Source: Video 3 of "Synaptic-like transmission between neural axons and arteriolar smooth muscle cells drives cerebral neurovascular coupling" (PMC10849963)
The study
The authors ask how active neurons signal to the small arteries (arterioles) of the mouse cerebral cortex to change blood flow. They examine how nerve fibres and arteriolar smooth muscle cells are arranged, in brain tissue and in culture, and test glutamate receptors in the muscle cells.

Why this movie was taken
It is part of the description of a culture system in which neurons and arteriolar smooth muscle cells are grown together. Freshly dissociated cortical neurons were added to mixed primary cells already growing from neonatal SMACreER:Ai14 mouse brains. After tamoxifen, the smooth muscle cells carry tdTomato (orange-red); neurons are unlabelled and seen only in bright field. Unlabelled, fibroblast-like cells can also be present. The mixed cells came from either the leptomeninges (pial arterioles) or the brain tissue itself; which is shown here is not stated. Single view, bright field overlaid with fluorescence. The printed clock reads 1 min in the first frame and 908 min in the last; whether this is one continuous field is not certain. Scale bar 20 µm.

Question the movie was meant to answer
How do neurons and their processes behave over time near labelled smooth muscle cells?

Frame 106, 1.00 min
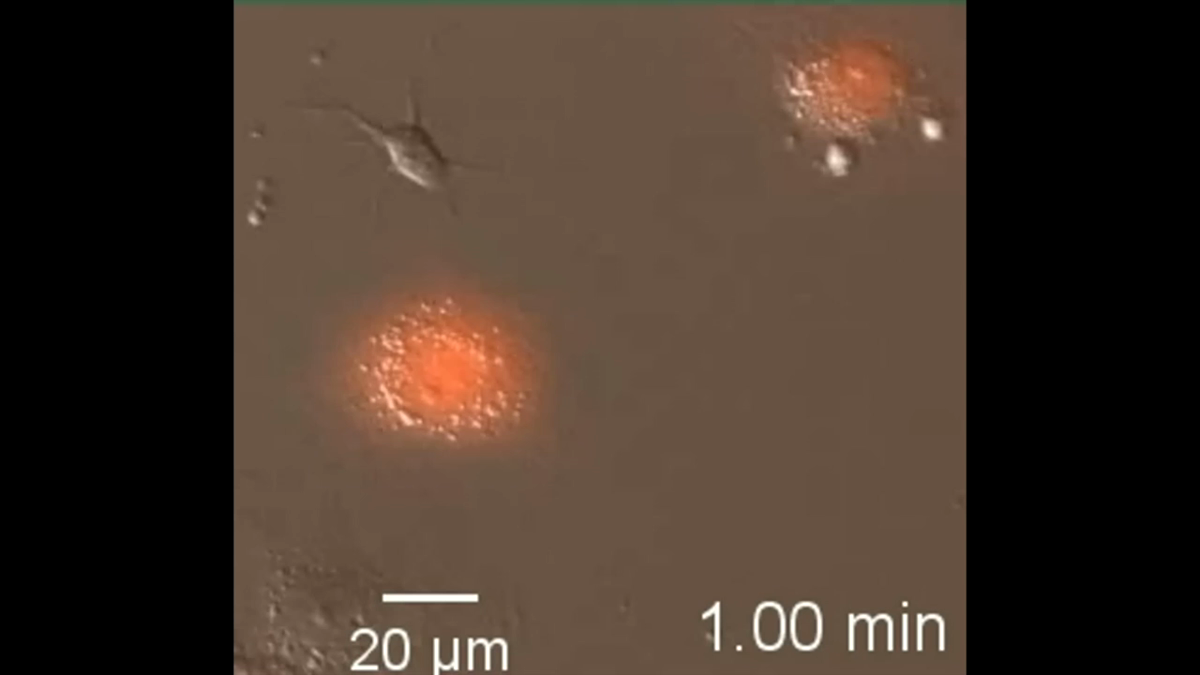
In the cortex, arteriolar smooth muscle sets vessel diameter, and so local blood flow, by contracting or relaxing. Active neurons influence that tone, classically through diffusible signals and intermediary cells such as astrocytes and endothelium; the study asks whether nerve fibres might also signal to the muscle directly, through glutamate receptors. This culture removes the vessel wall and tissue architecture, so it can show whether neurites approach and stay with muscle cells, though not whether they transmit signals.

At the start, the neuron and muscle cells are still separate. Two cells carry tdTomato, marking them as smooth muscle lineage. The nearer one is spread flat, tens of micrometres across, with fluorescence strongest over its thick centre, probably the nuclear region, ringed by refractile granules that may be lysosomes or lipid droplets. About 20 µm away, an unlabelled cell with a compact soma of 10–15 µm and several fine processes looks like a young neuron. Its longest process points away from the nearby muscle cell, while shorter ones probe other directions, so it is extending neurites with no visible contact yet. Whether the long one will become the axon cannot be told. A granular, unlabelled flat cell at the field's edge may be fibroblast-like, offering an alternative partner.

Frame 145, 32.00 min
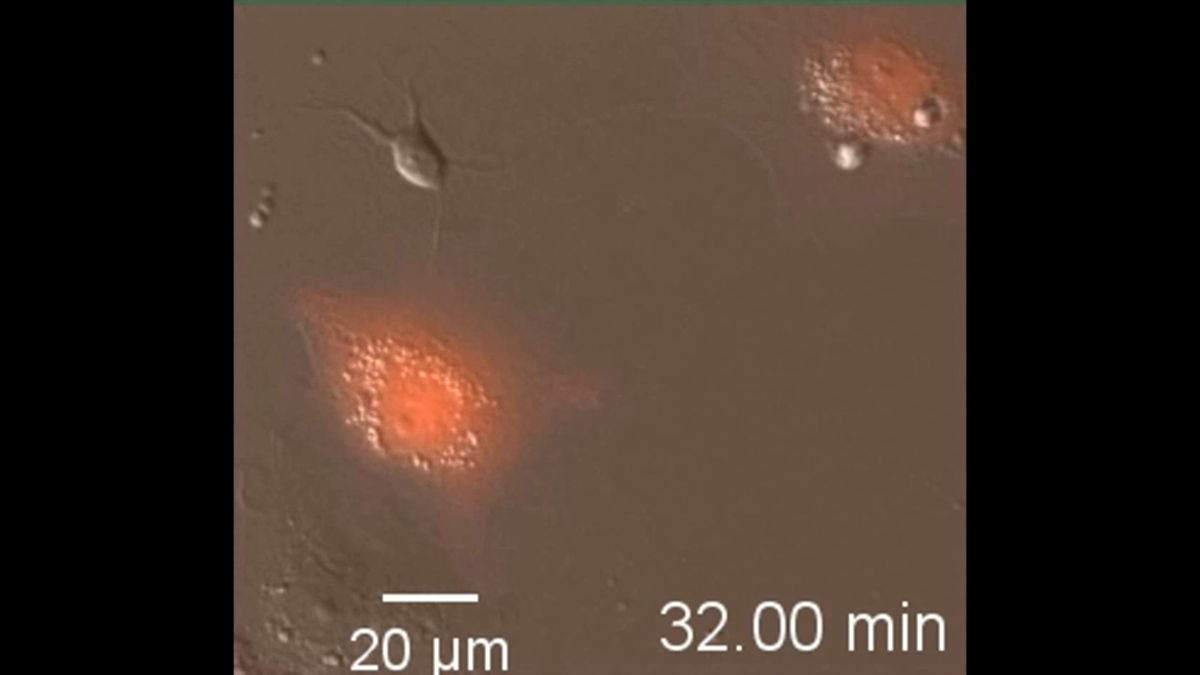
The nearby smooth muscle cell is actively reshaping, so it is a moving target for the neuron. Its granular centre narrows by nearly a third along the axis facing the neuron by 10 min and relaxes again by 32 min. From 13 min a ruffled margin appears more than 30 µm out and within minutes becomes a pointed corner. By 32 min further extensions reach outward, and the tdTomato-bright nuclear region lies 5–6 µm farther from the neuron, having also slid about 5 µm sideways. Such margins probably combine actin-driven protrusion with actomyosin tension between adhesions. The ruffle's sudden appearance could also mean that a thin, previously invisible sheet thickened or retracted, so the earlier 20 µm gap may have been overestimated.

The neuron's soma stays nearly in place while its fine processes rearrange. A neurite toward the muscle cell is about 13 µm long at 5 min, is lost from view at 8–10 min, then stands 8–10 µm long at an angle, and at 32 min again reaches about 13 µm, ending close to the faint tdTomato margin. This fits exploratory extension and retraction, but contact cannot be resolved. A faint unlabelled fibre also lies on the open substrate between the neuron and the second muscle cell; it may be matrix, a cell's trail or another neurite. Nothing yet separates attraction from random probing, and this slow remodelling is not evidence of a neuron-evoked contraction.

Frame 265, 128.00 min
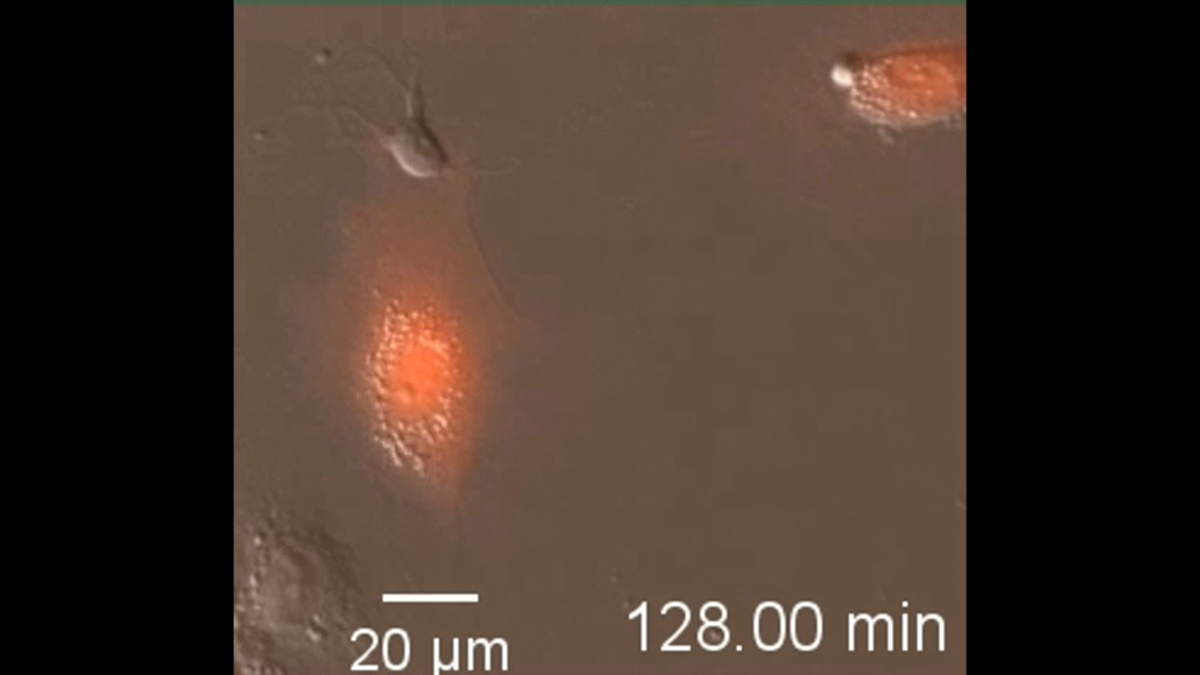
The smooth muscle cell, rather than the neuron, closes most of the gap. Its thin tdTomato-bearing sheet advances nearly 20 µm while the soma hardly moves. The neuron meets it with two fine neurites: by 63 min the sheet's blunt front, about 10 µm wide, has one neurite ending at each of its corners. By 97 min the front has broadened, and by 128 min it reaches the soma, probably touching or passing beneath it. The muscle cell withdraws its side extensions and lengthens along the axis toward the neuron, and its nuclear region moves about 7 µm that way, reversing the earlier retreat. This looks like polarised migration: actin-driven protrusion at the front, with contractile tension pulling the flanks into concave arcs between adhesions.

The facing neurites become hard to follow once the sheet arrives; they may have shortened or be lying on the sheet. Meanwhile, a fine process on another side of the soma lengthens and branches over open substrate, so outgrowth is not selectively aimed at muscle. The neurites might guide or anchor the sheet, but chance migration fits equally well, and apposition alone does not show a synapse.

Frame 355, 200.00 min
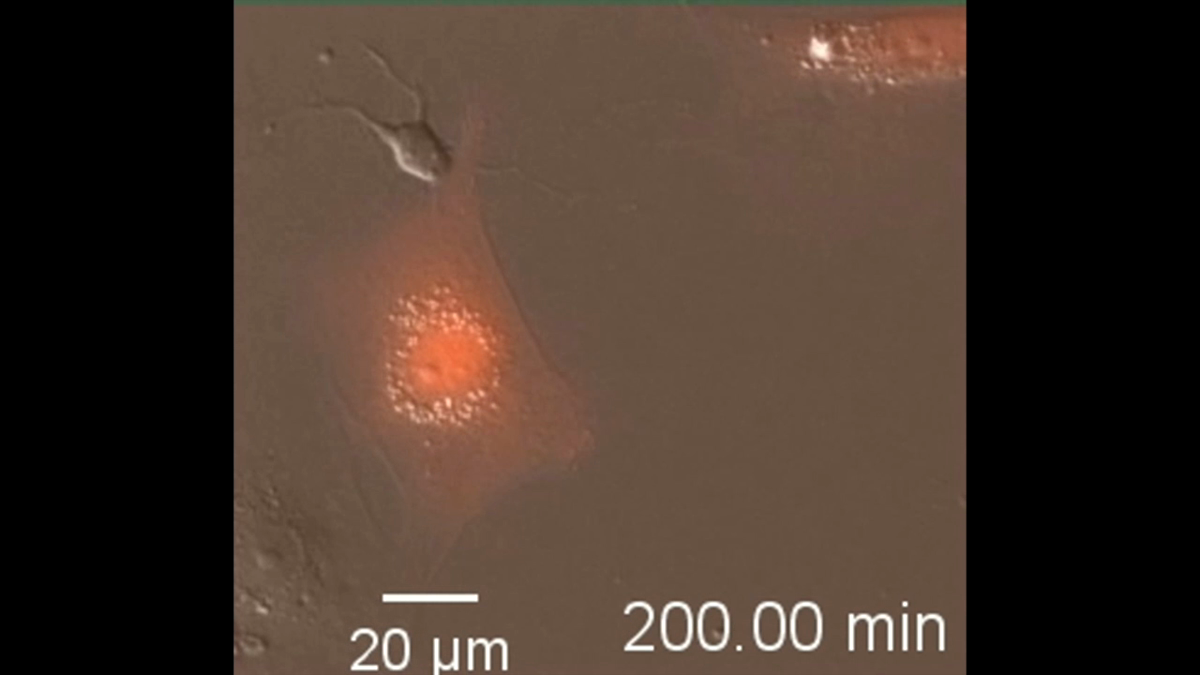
The smooth muscle cell only partly gives up its contact with the neuron, and its spreading is no longer directed mainly that way. Its sheet touches or underlies the soma at 140 min, then from about 150 min draws back from beneath it, while a tdTomato-bearing arm stays against one side of the soma. By 200 min this arm has narrowed and extends beyond the soma. Meanwhile, from about 152 min, the cell spreads a new sheet on another side, which becomes a ruffled corner, and its perinuclear region rounds up and shifts about 6 µm sideways. My earlier reading of polarised migration was too strong: this is closer to multipolar exploration, probably with competing actin protrusions and tension along the straightening edge.

The neuron keeps its place, so the retreating sheet does not visibly drag it. A fine strand 7–8 µm long joins the soma to the sheet from about 159 min. It stays at the same point of the soma through 200 min while the sheet shifts, so it is probably a facing neurite rather than a muscle retraction fibre. A lateral neurite lengthens into open space, so outgrowth still shows no clear preference for muscle.

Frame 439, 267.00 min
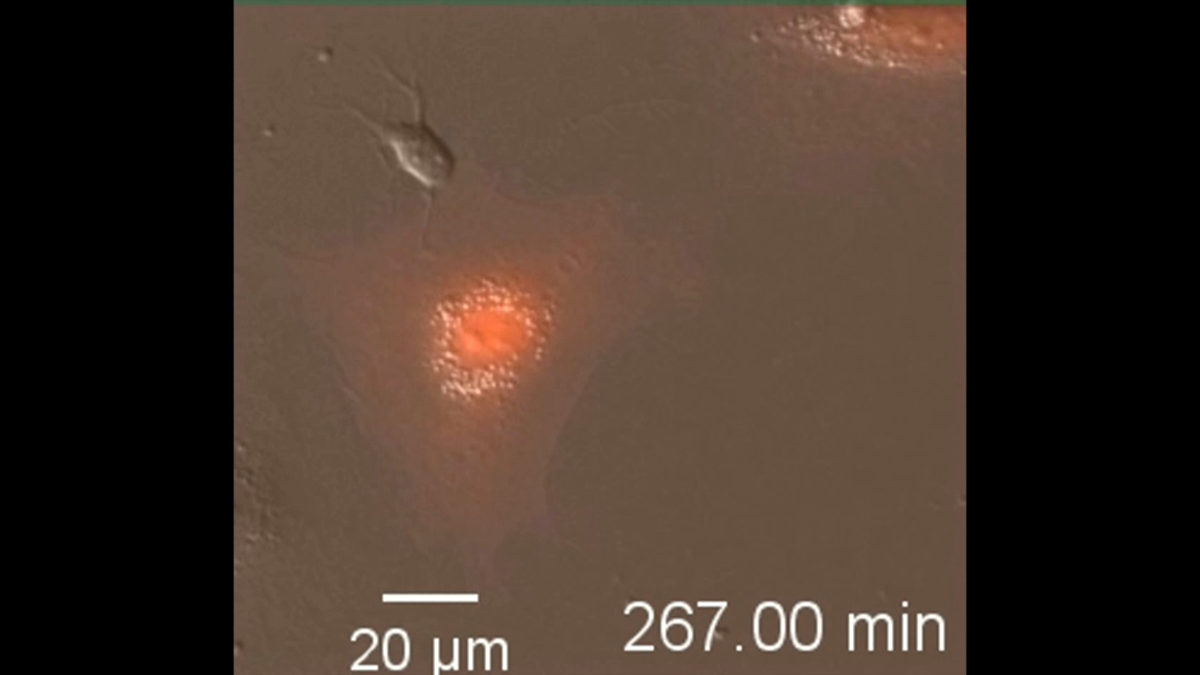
The smooth muscle cell repolarises away from the neuron, while the neuron lengthens a short process over the muscle sheet. A small side lamella at 212 min becomes a pointed corner by 221 min; the tdTomato-bearing arm beside the soma persists until 233 min, then withdraws by 245 min as the side protrusion fans out. By 267 min the cell has a broad front, a second pointed side extension and a tapering opposite end. Its nuclear region has moved about 10 µm, mostly toward the new front, probably as actin protrusion wins there and actomyosin pulls the cell body along. This supports multipolar exploration, with one direction now favoured.

The muscle-facing neurite was about 8 µm long at 200 min; it is about 11 µm long over the sheet by 229 min, with the arm still in place, and near 15 µm by 267 min. Arm withdrawal therefore did not simply uncover it or draw it out, and growth on the sheet is the simplest reading. A second, fainter process also points toward the sheet from about 251 min. The lateral neurite into open space is no longer visible and one far-side process looks shorter, so contact-stabilised growth is possible, but whether the neurite adheres is unknown.

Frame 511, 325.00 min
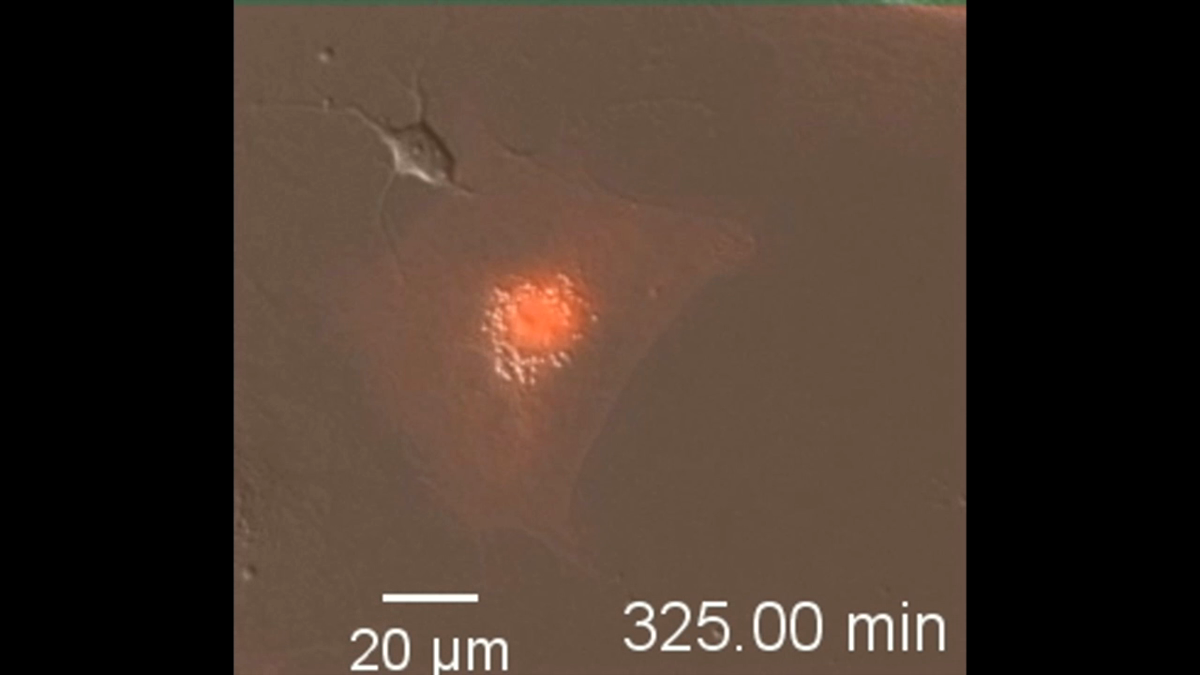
The smooth muscle cell keeps migrating toward its chosen side, while the neuron trades one muscle-facing neurite for another. The nuclear region moves about 11 µm in 58 min, and the leading margin narrows into a pointed corner almost 50 µm ahead of it. Part of the granule cluster lags behind, as expected if the perinuclear region is pulled forward. The straightened flank suggests tension between adhesions. The second tdTomato cell's body leaves the field while the neuron stays in place, so muscle motility is not confined to the cell beside the neuron.

The neurite on the sheet bends by 296 min, then shortens to a stub of 5–7 µm pointing toward the muscle's advancing side; the sheet may be dragging it, or it may be retracting. This weakens contact-stabilised growth. The second, previously faint process is distinct by 303 min and about 23 µm long by 325 min, but it runs mostly over open substrate, with only its tip at the sheet's rear margin. By 320–325 min one of the neuron's older far-side processes also extends at least 30 µm into open space, so muscle is still not clearly preferred.

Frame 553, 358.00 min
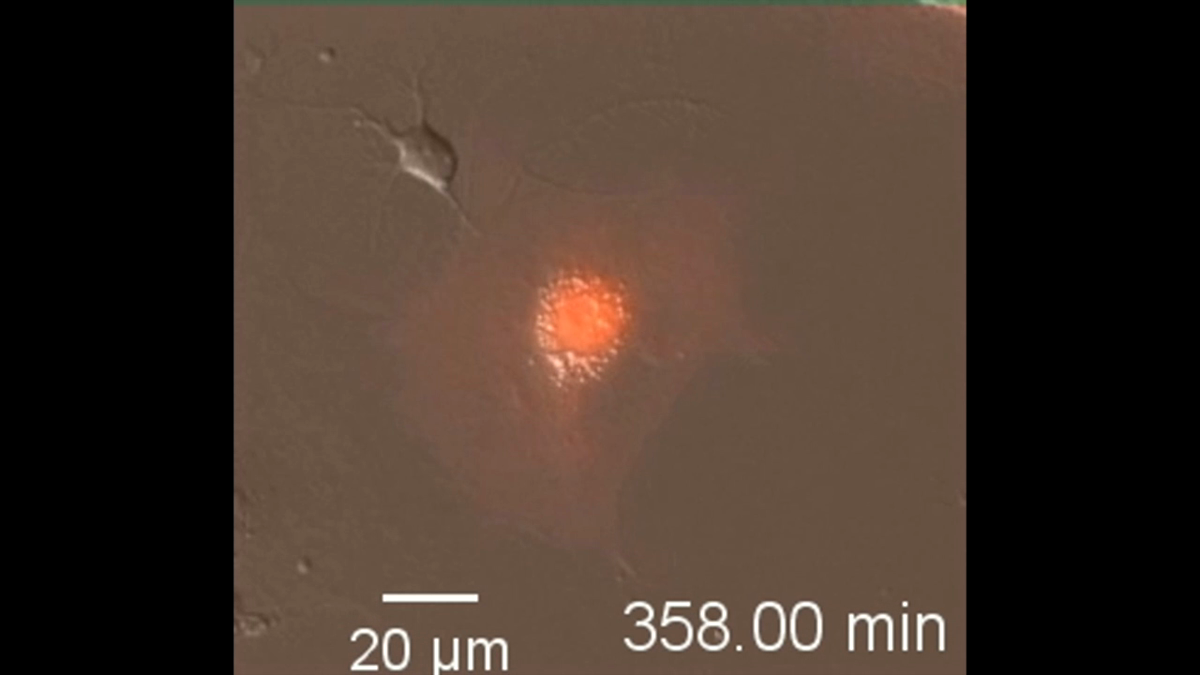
The smooth muscle cell moves its body up behind the front it has already laid down, about one and a half times faster than before. The tdTomato-bright nuclear region travels nearly 10 µm in 33 min, yet the leading margin gains only a few micrometres and reorganises. The pointed corner has blunted by 341 min, the straight flank beside it fills with sheet, and a new spike stands on that flank by 358 min. The rear margin retreats about 10 µm, leaving a thin, pointed tail. This fits actomyosin contraction and rear release, with adhesions at the old corner probably turning over as actin protrusion spreads sideways.

The neuron's soma hardly moves, while its muscle-facing stub regrows to about 11 µm over the sheet, so shortening was not final. It points toward the departing cell body, so drag is as likely as growth. The other muscle-facing process now looks shorter and lies away from the withdrawing sheet. A faint far-side neurite persists in open space, so neurites still show no clear preference for muscle.

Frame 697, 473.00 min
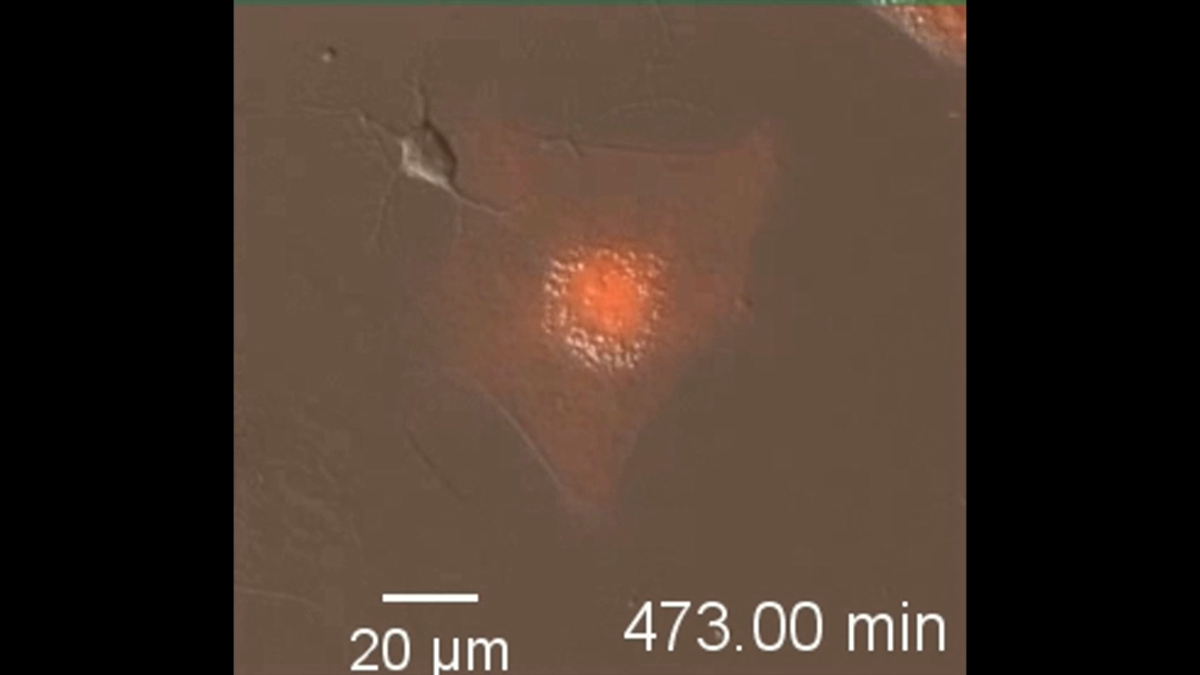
The smooth muscle cell stops migrating and re-engages the neuron's side, so the committed direction I described earlier did not last. The nuclear region shifts about 9 µm sideways by 416 min, then stalls and drifts 5–6 µm back. As it slows, the granules spread a little more evenly around it, though they stay denser on one side. The tdTomato-bearing sheet tightens into pointed corners joined by concave edges, one beside the neuron's soma from about 397 min; the edge between the corners facing the neuron and the second cell then straightens by 473 min. Meanwhile, the opposite tail narrows. Actin protrusion between adhesions against actomyosin tension probably explains this.

The neuron stays put while its muscle-facing neurite lengthens to about 20 µm by 397 min, then swings sideways. From 431 to about 459 min a thin line joins its tip to a kinked strand at the muscle's margin, where the substrate fibre meets the sheet. The line appears along some 15 µm within about 5 min and is lost by 464 min, leaving the neurite bent over the sheet for about 13 µm. The neurite may have grown rapidly onto the strand and let go, or a strand of other origin briefly adhered to it. Far-side processes also persist, so selectivity remains unproven. The second tdTomato cell returns to the field's edge.

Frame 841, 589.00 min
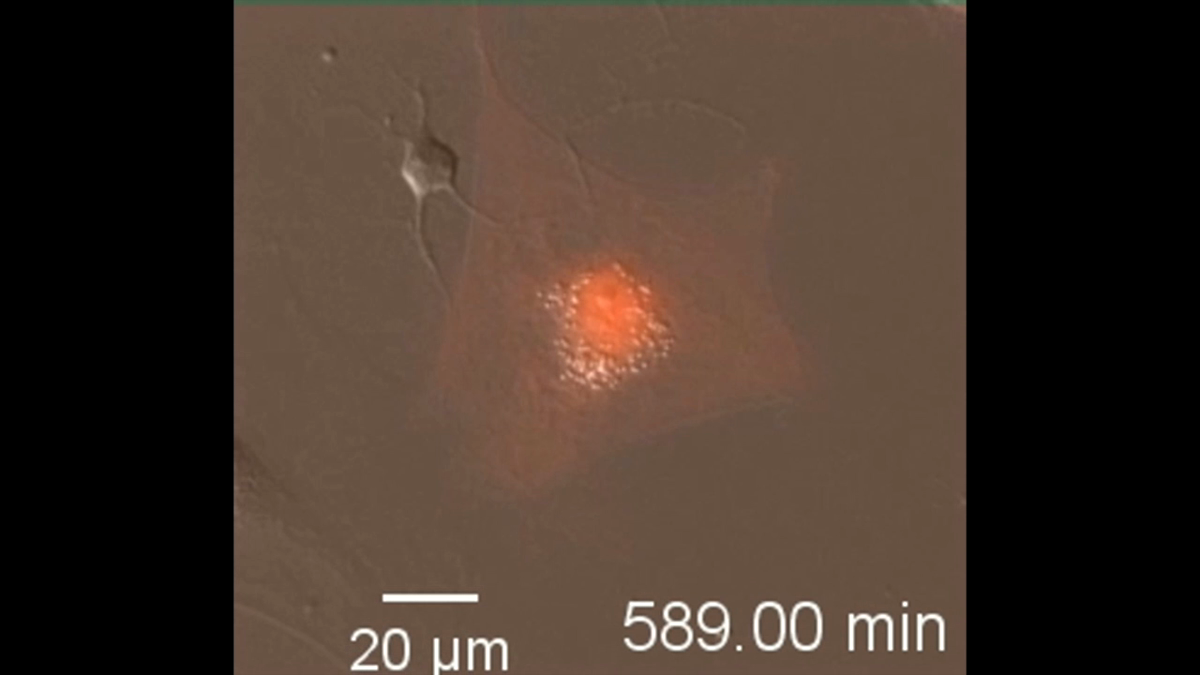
The smooth muscle cell now explores in place: its tdTomato-bright nuclear region wanders up to 8 µm but ends only about 4 µm from where it was 116 min earlier, while its thin sheet is rebuilt around it. A spike beyond one flank at 493 min becomes a corner by 512 min and the main point by 550–569 min, as the neighbouring corner fades, then reappears by 589 min. The narrow tail forks and broadens into a foot. Beside the neuron, a tapering arm passes the soma and reaches about 30 µm beyond it. The concave edges suggest that several actin-driven protrusions compete under actomyosin tension, so no direction wins.

The neuron stays put as the arm slides by. Its muscle-facing neurite straightens over the sheet, then bends and shortens by 589 min. Another process becomes thicker and about 25 µm long, its tip reaching the sheet's margin, while some far-side branches look fainter or shorter. That may be the first hint of a bias toward muscle, but the sheet occupies much of that side, so chance encounter remains likely.

